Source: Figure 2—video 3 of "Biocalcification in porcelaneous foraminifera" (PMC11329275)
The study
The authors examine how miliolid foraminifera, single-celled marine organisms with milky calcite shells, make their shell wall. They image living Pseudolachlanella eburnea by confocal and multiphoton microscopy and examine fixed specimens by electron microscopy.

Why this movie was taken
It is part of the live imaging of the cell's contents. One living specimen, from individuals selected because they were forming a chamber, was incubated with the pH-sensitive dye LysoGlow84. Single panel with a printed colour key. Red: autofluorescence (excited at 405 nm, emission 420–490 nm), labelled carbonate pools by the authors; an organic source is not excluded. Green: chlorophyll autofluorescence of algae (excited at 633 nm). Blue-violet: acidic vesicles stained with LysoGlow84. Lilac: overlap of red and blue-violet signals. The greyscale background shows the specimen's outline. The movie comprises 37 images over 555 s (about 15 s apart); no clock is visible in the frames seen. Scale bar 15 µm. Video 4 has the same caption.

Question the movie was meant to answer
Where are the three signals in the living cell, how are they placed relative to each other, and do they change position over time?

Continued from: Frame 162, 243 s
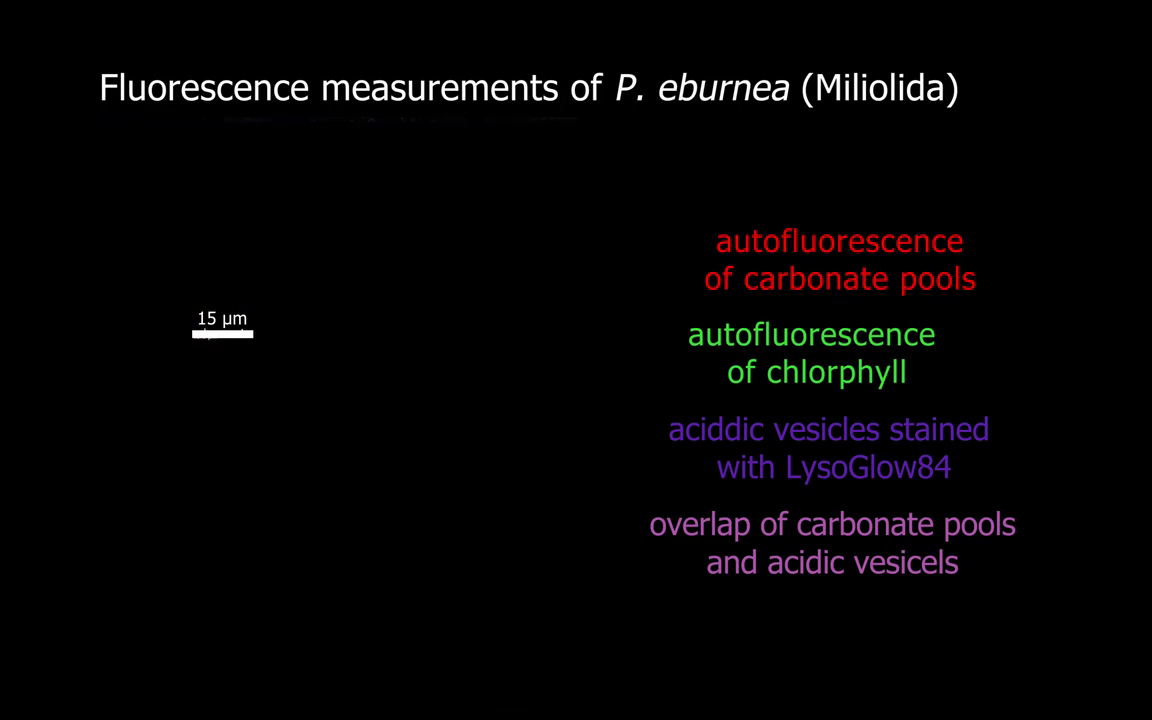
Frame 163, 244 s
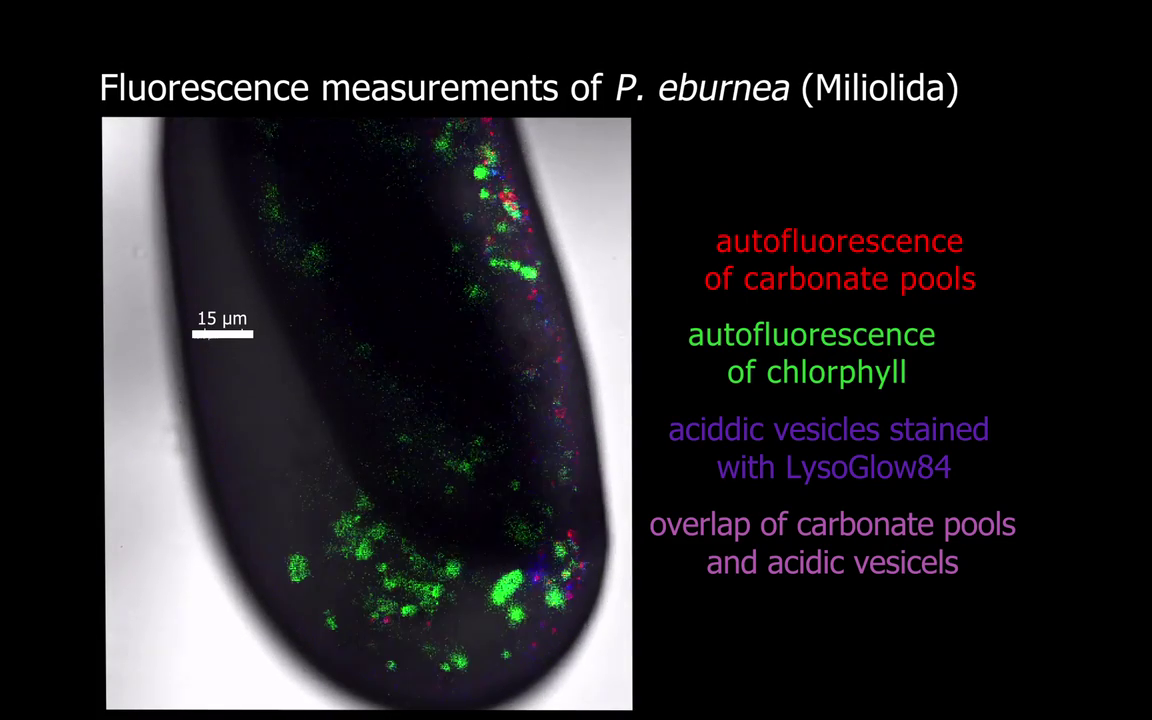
The cell is intact and keeps its cargo in distinct regions, so the blank was a break in the movie, as suspected, not a biological event. The contents are in a different arrangement, and no cell could rearrange them in a second: the stout rod that had crept toward the opposite flank lies about 30 µm back near the bend, before even its position at 0 s, and chlorophyll signal covers about twice the area it did at 235 s. The movie has probably restarted from an earlier stage of the recording.

As a snapshot, small carbonate-labelled bodies again line the flank in a file just inside the cell's edge, mostly without obvious LysoGlow84, and a larger aggregate farther along sits against chlorophyll. LysoGlow84 is strongest at the bend, as a diffuse patch between algae, with overlap at nearby spots. That fits carbonate pools kept largely apart from acidic compartments, though contact at the bend could be stacking or digestive residue.

Most algae in the inner cluster at the rounded end show little LysoGlow84. They may not be in strongly acidic digestive vacuoles, but weak dye entry or depth could also explain this, so food and retained algae remain indistinguishable.

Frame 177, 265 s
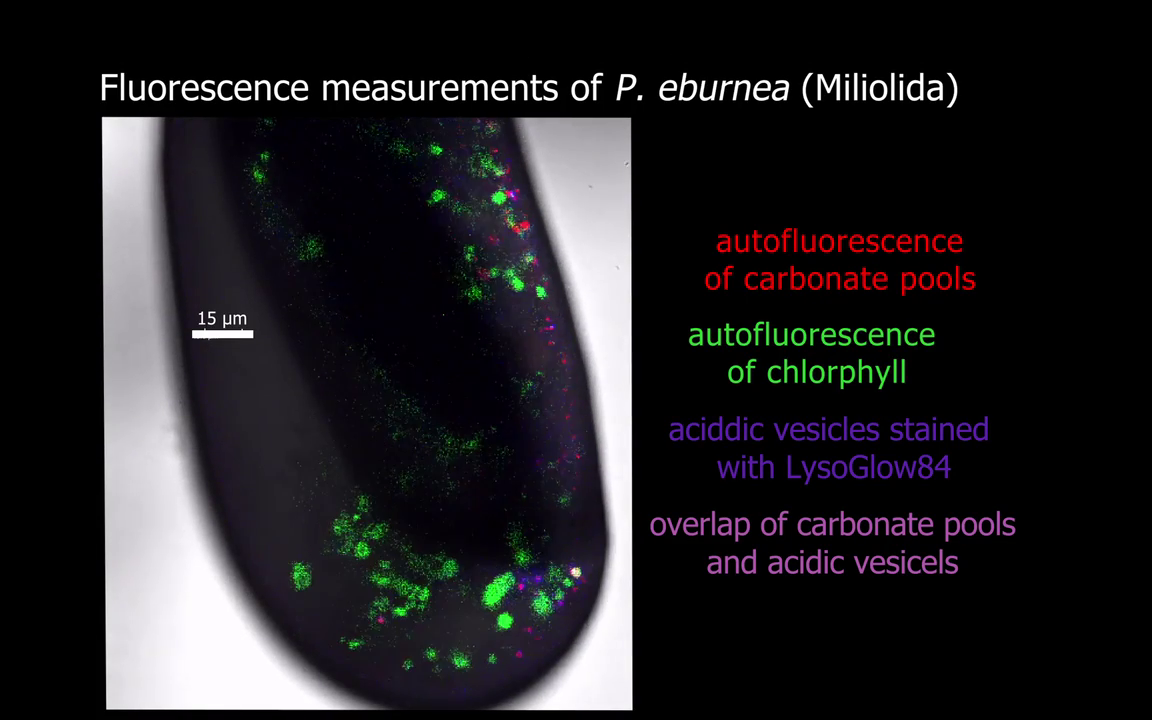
The cell brings streams together at the rounded end, so my earlier picture of one broad circulation was too simple. After a held image, the outer-layer algae nearer the bend move 3–4 µm toward the opposite flank, while others beyond them come back from it by 4–7 µm. The two groups approach each other rather than passing in neighbouring lanes. In another foraminifer, granules stream both ways in the pseudopodia and cytoplasm streams within the outer chambers [PMC5094710]; motors pulling both ways would fit here, but so would bulk flows that meet.

On the flank, the large carbonate-labelled aggregate and a nearby round alga advance about 7 µm toward the bend, and a chlorophyll-bearing chain ahead of them separates into bodies, the leader pulling away. At the bend, the LysoGlow84 patch resolves into smaller spots, some touching carbonate signal. Beside them, a compact body becomes bright in carbonate, chlorophyll and LysoGlow84 signals, possibly a digestive vacuole with residue, though stacking remains possible. Most carbonate spots on the flank still lack clear LysoGlow84.

Images change about every 9 s by label but were taken 15 s apart, so speeds read from the labels are about 1.7 times too high.

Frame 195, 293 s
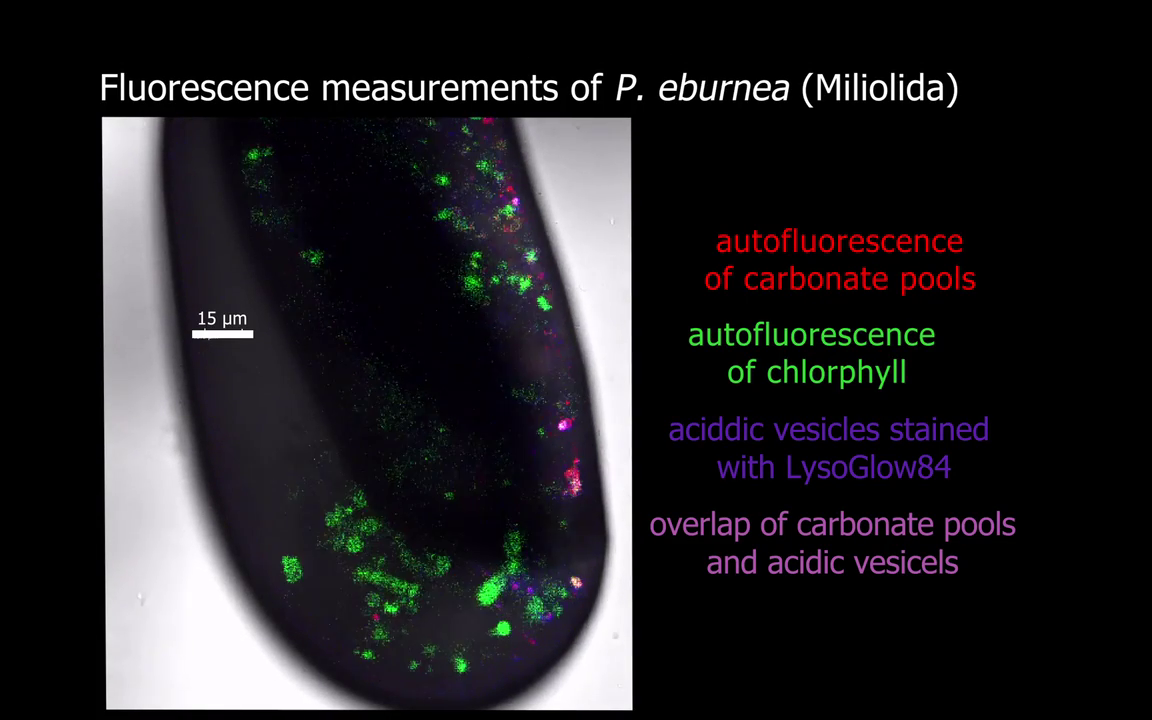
The cell brings new carbonate-labelled cargo into view on the flank just before the bend, while the outer stream at the rounded end stalls and begins to turn round. The alga coming back from the opposite flank slows from about 2 µm to under 1 µm per image, algae nearer the bend almost stop, and the outermost alga on the opposite-flank side reverses by 284 s and climbs about 3 µm. Such a reversal means direction here is not fixed; a change in motor balance or in local cytoplasmic pressure could cause it.

On the flank, an aggregate appears faintly by 274 s, brightens by 284 s and moves about 5 µm toward the rounded end by 293 s. It gains chlorophyll and LysoGlow84 overlap at its leading end, so food residue is as plausible as a carbonate store. The aggregate farther back had faded, but more than 50 µm separates them, so the new one more likely rose into focus than raced ahead or mineralised here.

Behind it, a strongly double-labelled spot appears at 284 s and barely moves, so neighbours again travel independently. At the bend, the compact triple-labelled body keeps all three signals while drifting about 2–3 µm, making chance stacking less likely and a mixed digestive vacuole more plausible.

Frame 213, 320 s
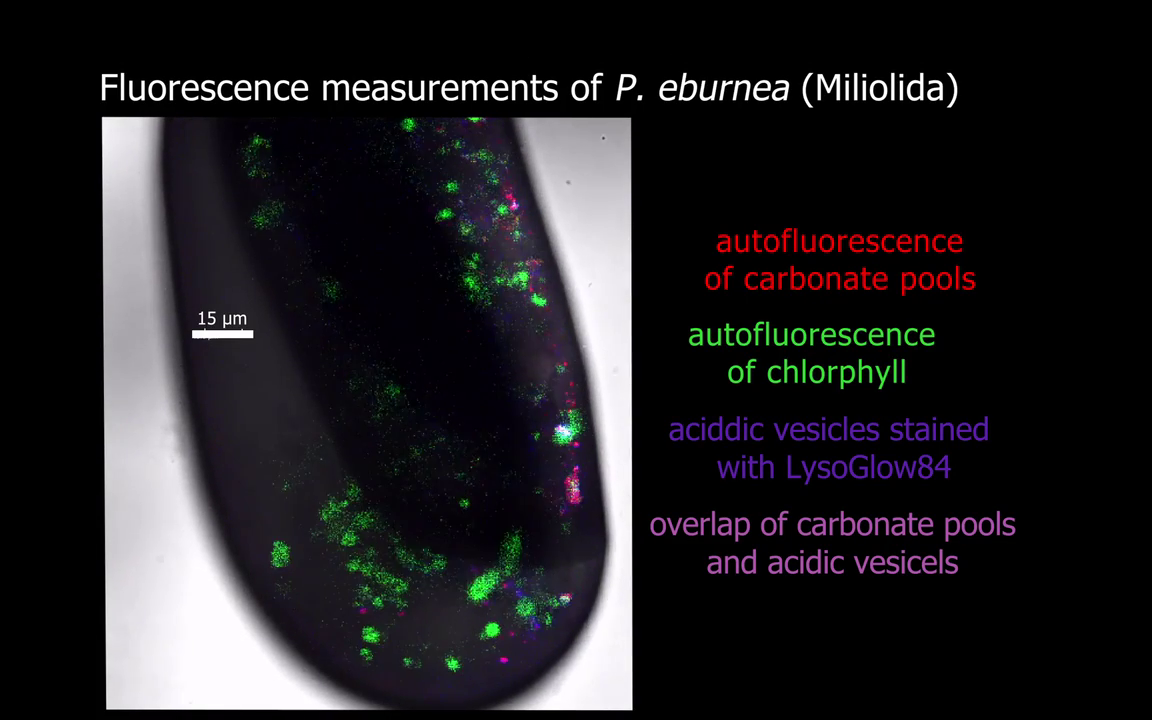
The cell brings an alga against the double-labelled carbonate spot on the flank. Chlorophyll signal emerges beside the spot, strengthens, and by 320 s forms a body 7–9 µm across with carbonate and LysoGlow84 signals at one edge. The spot itself has moved only about 2 µm, so the alga probably rose into focus. Food being digested in an acidic vacuole with fluorescent residue would fit, but so would chance stacking. More small carbonate spots line the edge behind them without clear LysoGlow84, so overlap is still the exception there.

Ahead, the mixed aggregate creeps about 2 µm. The triple-labelled body at the bend travels 4–5 µm, and its carbonate signal shifts to the trailing edge while chlorophyll and LysoGlow84 stay together in front. A carbonate-labelled body may have been lying against an acidic food vacuole rather than inside it, though channels scanned in turn could add to an offset along the line of travel.

Algae on the bend side of the rounded end move 2–3 µm toward the opposite flank, where an outer alga climbs about 4–5 µm away from the end; another, which had been coming back, has stopped. Farther up, an inner chlorophyll body moves roughly 9 µm toward the end, supporting two-way traffic.

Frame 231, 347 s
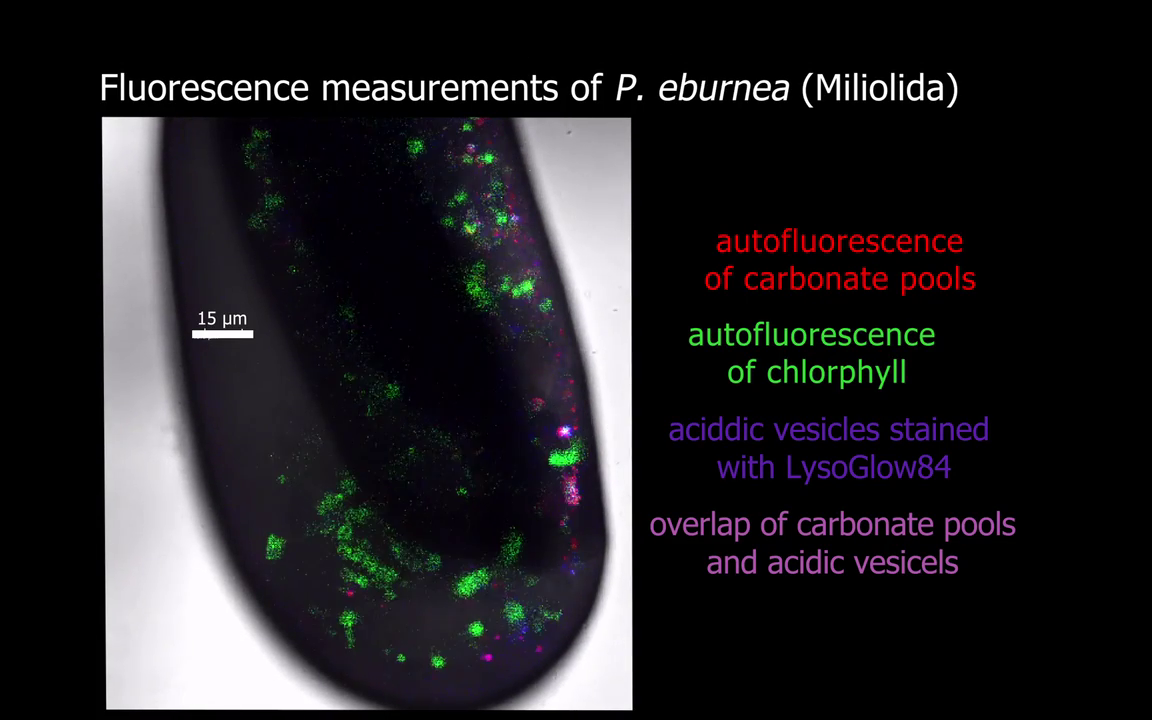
The cell moves an alga past the double-labelled spot on the flank, so the two are separate bodies. The alga slides about 6–9 µm toward the rounded end and turns across the flow, while the spot stays almost in place and keeps its carbonate and LysoGlow84 signals. My suggestion of food digesting in one shared acidic vacuole now looks unlikely; they probably overlapped in passing. The mixed aggregate ahead creeps only about 1 µm, so cargo bunches before the bend. Small carbonate and LysoGlow84 signals appear beyond it by 347 s, probably entering focus.

At the bend, the formerly triple-labelled body loses its carbonate signal but keeps chlorophyll and LysoGlow84 together until it leaves view by 347 s. That strengthens the case for an acidic food vacuole that had a separate carbonate-labelled body beside it.

The reversal at the rounded end is complete: the alga that had come back and stopped now moves about 5 µm toward the opposite flank, its neighbour about 7 µm, and an alga and a compact carbonate-labelled spot about 4 µm each.

From 338 s the images are those of the movie's opening again, so the stretch from 244 s belongs before 0 s and shows how the alga and spot came together.

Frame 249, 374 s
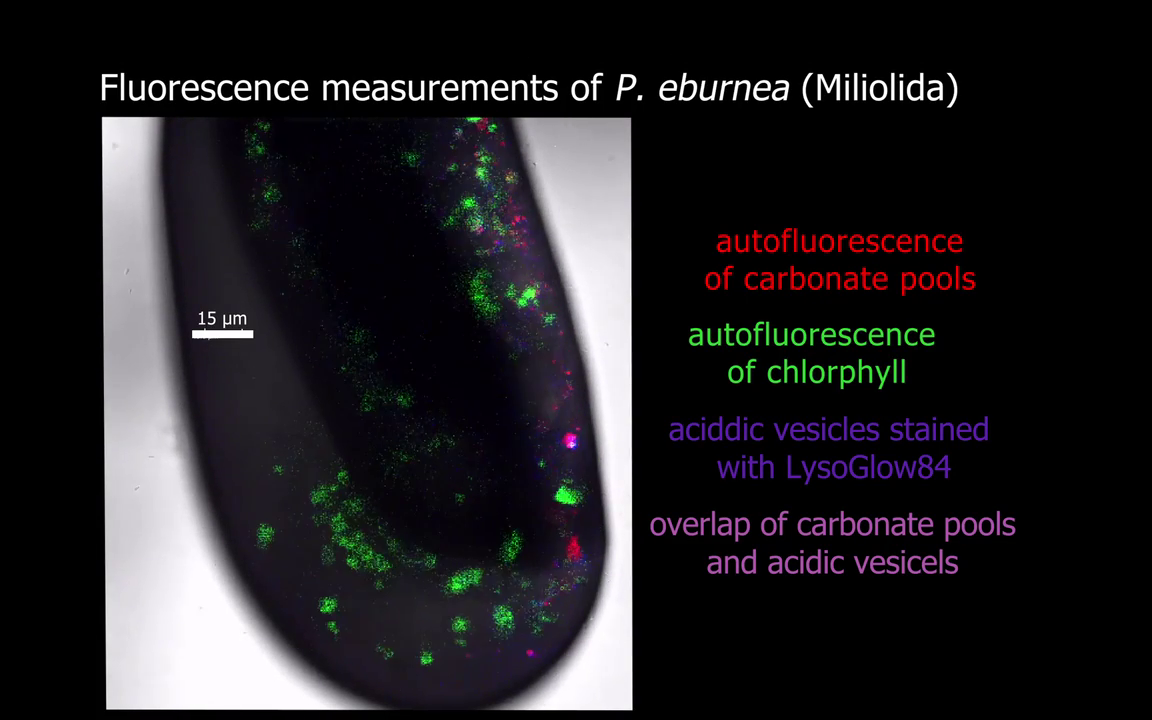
The cell breaks up the queue before the bend by moving each body at its own pace. These are the images of about 8–42 s shown again, so they refine that account rather than add a second case. The mixed aggregate advances slowly at first, then surges about 9 µm in the last image step, for a total of about 14 µm. The alga behind it follows about 9 µm, while the double-labelled spot creeps only about 3 µm. The bunching was therefore temporary, and separate motor attachment or faster lanes fit better than a shared vacuole.

As it surges, the aggregate becomes compact and shows mainly carbonate signal. An acidic vesicle may have separated from it, but rotation or defocus could also remove the LysoGlow84 overlap. The slow spot shows carbonate and LysoGlow84 offset within one body, and a smaller pair at the bend looks similar at 365 s. Both suggest adjoining compartments rather than carbonate inside an acidic vesicle, though sequential scanning could contribute.

Outer algae at the rounded end move about 3–6 µm toward and up the opposite flank, while the inner cluster follows by 2–3 µm.

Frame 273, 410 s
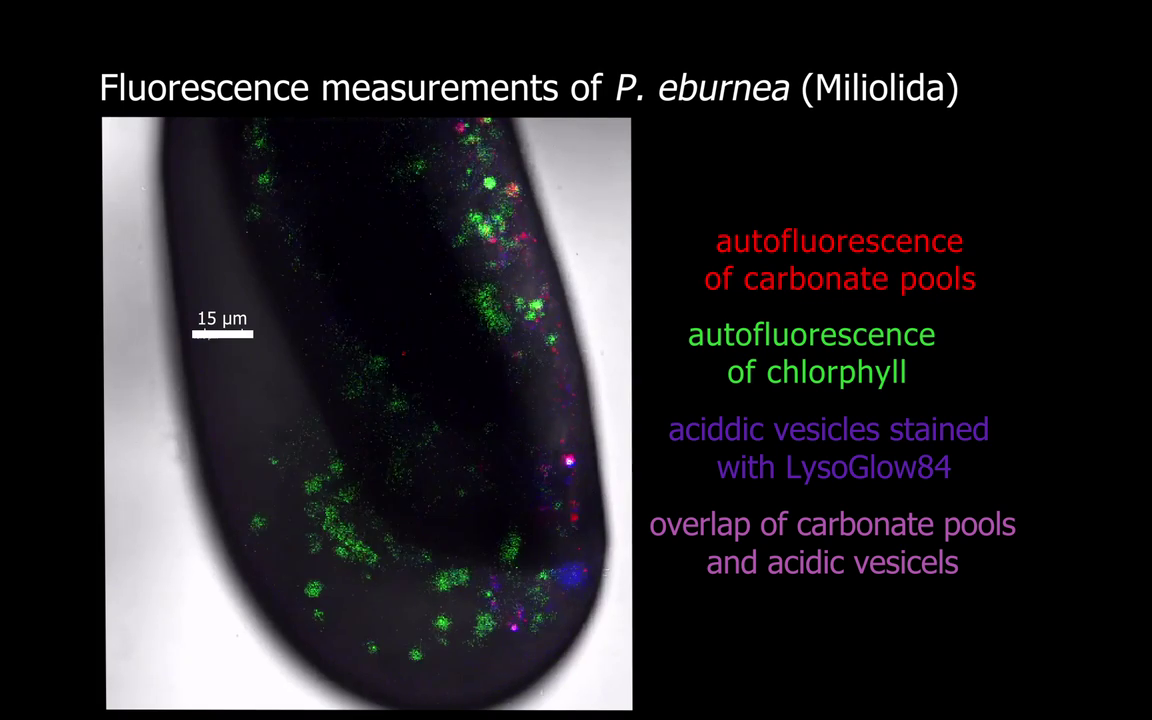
The cell carries the flank alga into the bend, where a large acidic compartment then comes into view. These are the images of about 35–80 s again. The alga advances about 5 µm, then roughly 13 µm in one image step, with carbonate signal at its leading edge. Its chlorophyll signal then shrinks to a small body that moves on, and by 410 s a LysoGlow84 patch 7–8 µm wide lies where the alga had been. Acidification and digestion that fast are unlikely; a vacuole probably entered focus as the alga left. This is the same single sighting as at 74 s, so it says nothing about whether such compartments pass the bend repeatedly. The patch has little carbonate signal.

The carbonate aggregate ahead of the alga is no longer identifiable by 386 s, probably defocused. The slow spot creeps, then moves about 3 µm in the last step, keeping both signals. They now overlap at its core, so my adjoining-compartments reading is weaker. Just ahead of it, small carbonate bodies without clear LysoGlow84 move about 5 µm.

Outer algae shift 2–4 µm toward the opposite flank, the inner cluster about 3 µm.

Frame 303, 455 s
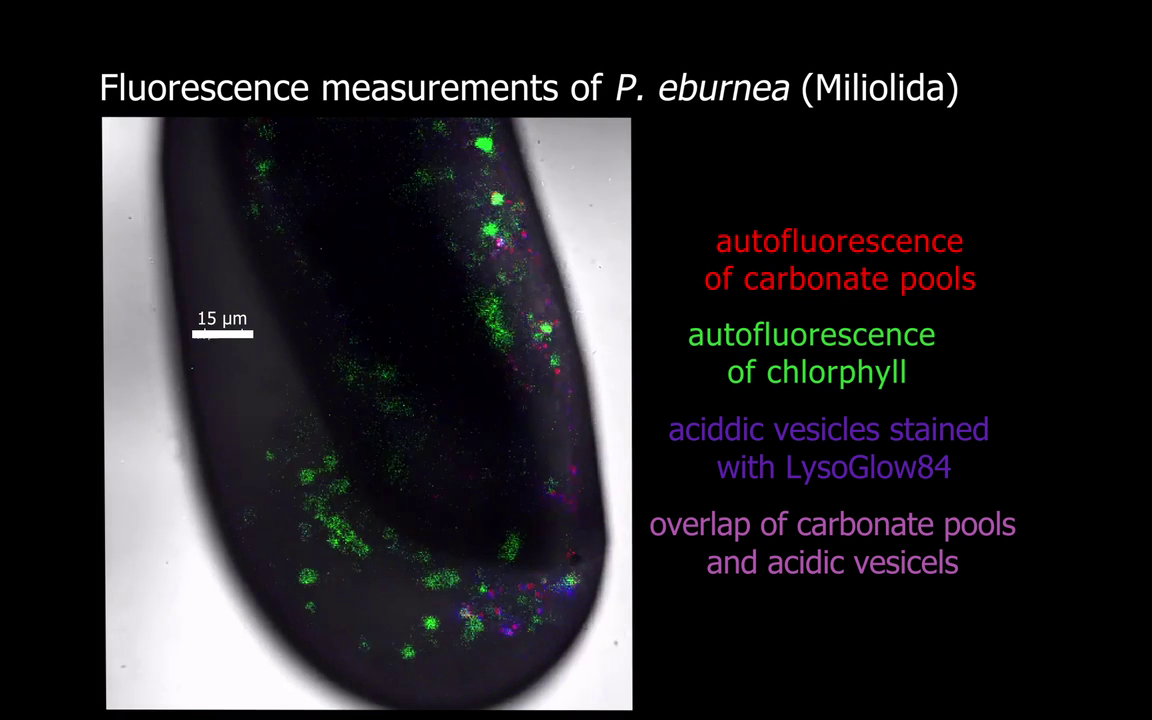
The cell speeds its slow double-labelled body down the flank, by roughly 2, 2.5, 3.5 and then 3 µm per 15 s image step, until it is no longer recognisable at 455 s near the bend. These are the images of about 71–124 s again. The body's signals lie close together while it creeps, but by 448 s LysoGlow84 sits about 3 µm ahead of the carbonate signal. An acidic vesicle may be parting from a carbonate pool; yet this is the same offset as at 107 s, not a second case, and it appears during faster travel, as sequential scanning would also produce, so it shows neither separation nor a pH change.

At the bend, the large LysoGlow84 patch gives way by 425 s to small mixed signals, again more likely through movement out of focus than neutralisation. Carbonate-labelled bodies from the flank then collect there beside chlorophyll and LysoGlow84 sites, so carbonate and acidic bodies mingle more closely here than on the flank. The dark, non-fluorescent body, possibly dense waste or mineral, also reaches the bend.

Outer algae advance only 2–3 µm, and the small inner rod stays put.

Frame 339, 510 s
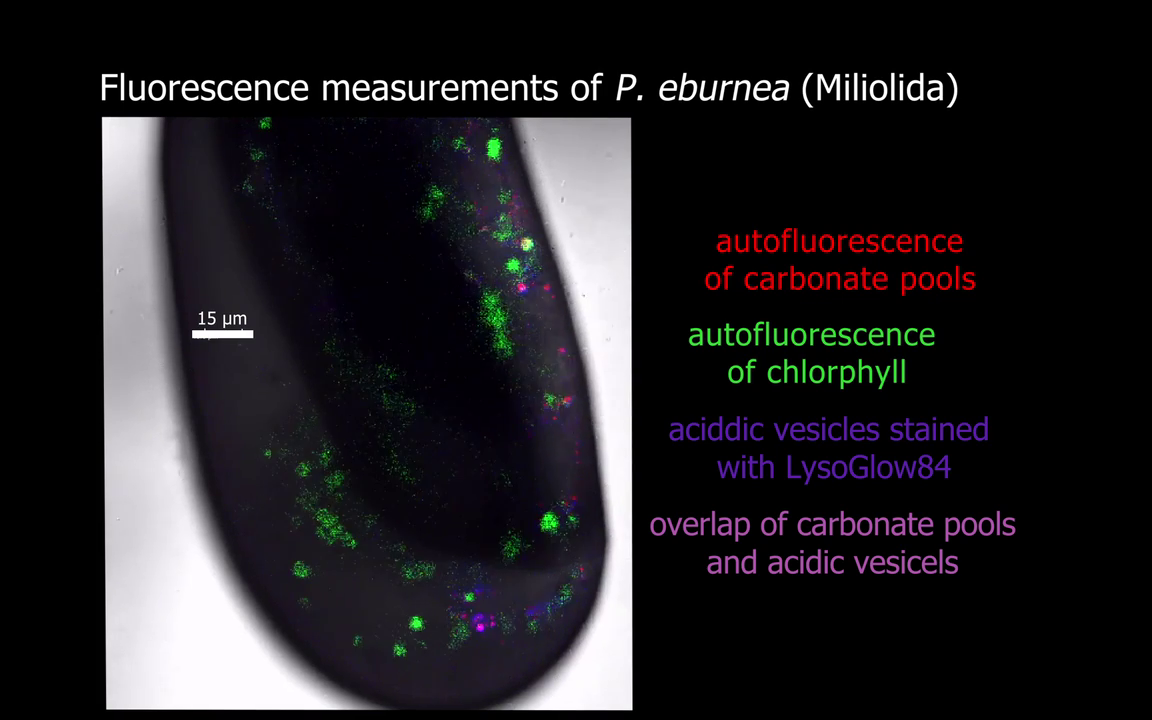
The cell carries a mixed convoy down the carbonate-rich flank. These are the images of about 116–178 s again, now with the convoy's earlier approach in one view. Two algae and a double-labelled spot just ahead of them travel about 11–14 µm in the same order, and the spot shows both carbonate and LysoGlow84 signals at the end. Such lasting contact suits one shared compartment or two tethered vesicles better than chance stacking, but residue in a lysosome remains possible. Farther along, an alga–carbonate cluster gradually accelerates over about 17 µm, with carbonate spots beside its chlorophyll and little LysoGlow84, while the deep elongated body barely moves.

Before the bend, a bright alga appears by 501–510 s, probably entering focus. At the rounded end, mixed acidic and carbonate signals are widespread until about 492 s, then contract to a compact, strongly overlapping group and fainter LysoGlow84 patches. Departure from focus is likelier than neutralisation; vesicle fusion is possible but was not seen.

Outer algae creep about 2 µm toward or up the opposite flank, while the stout rod goes about 6 µm the same way. The small inner rod does not measurably move, which fits anchoring or a quiet layer.

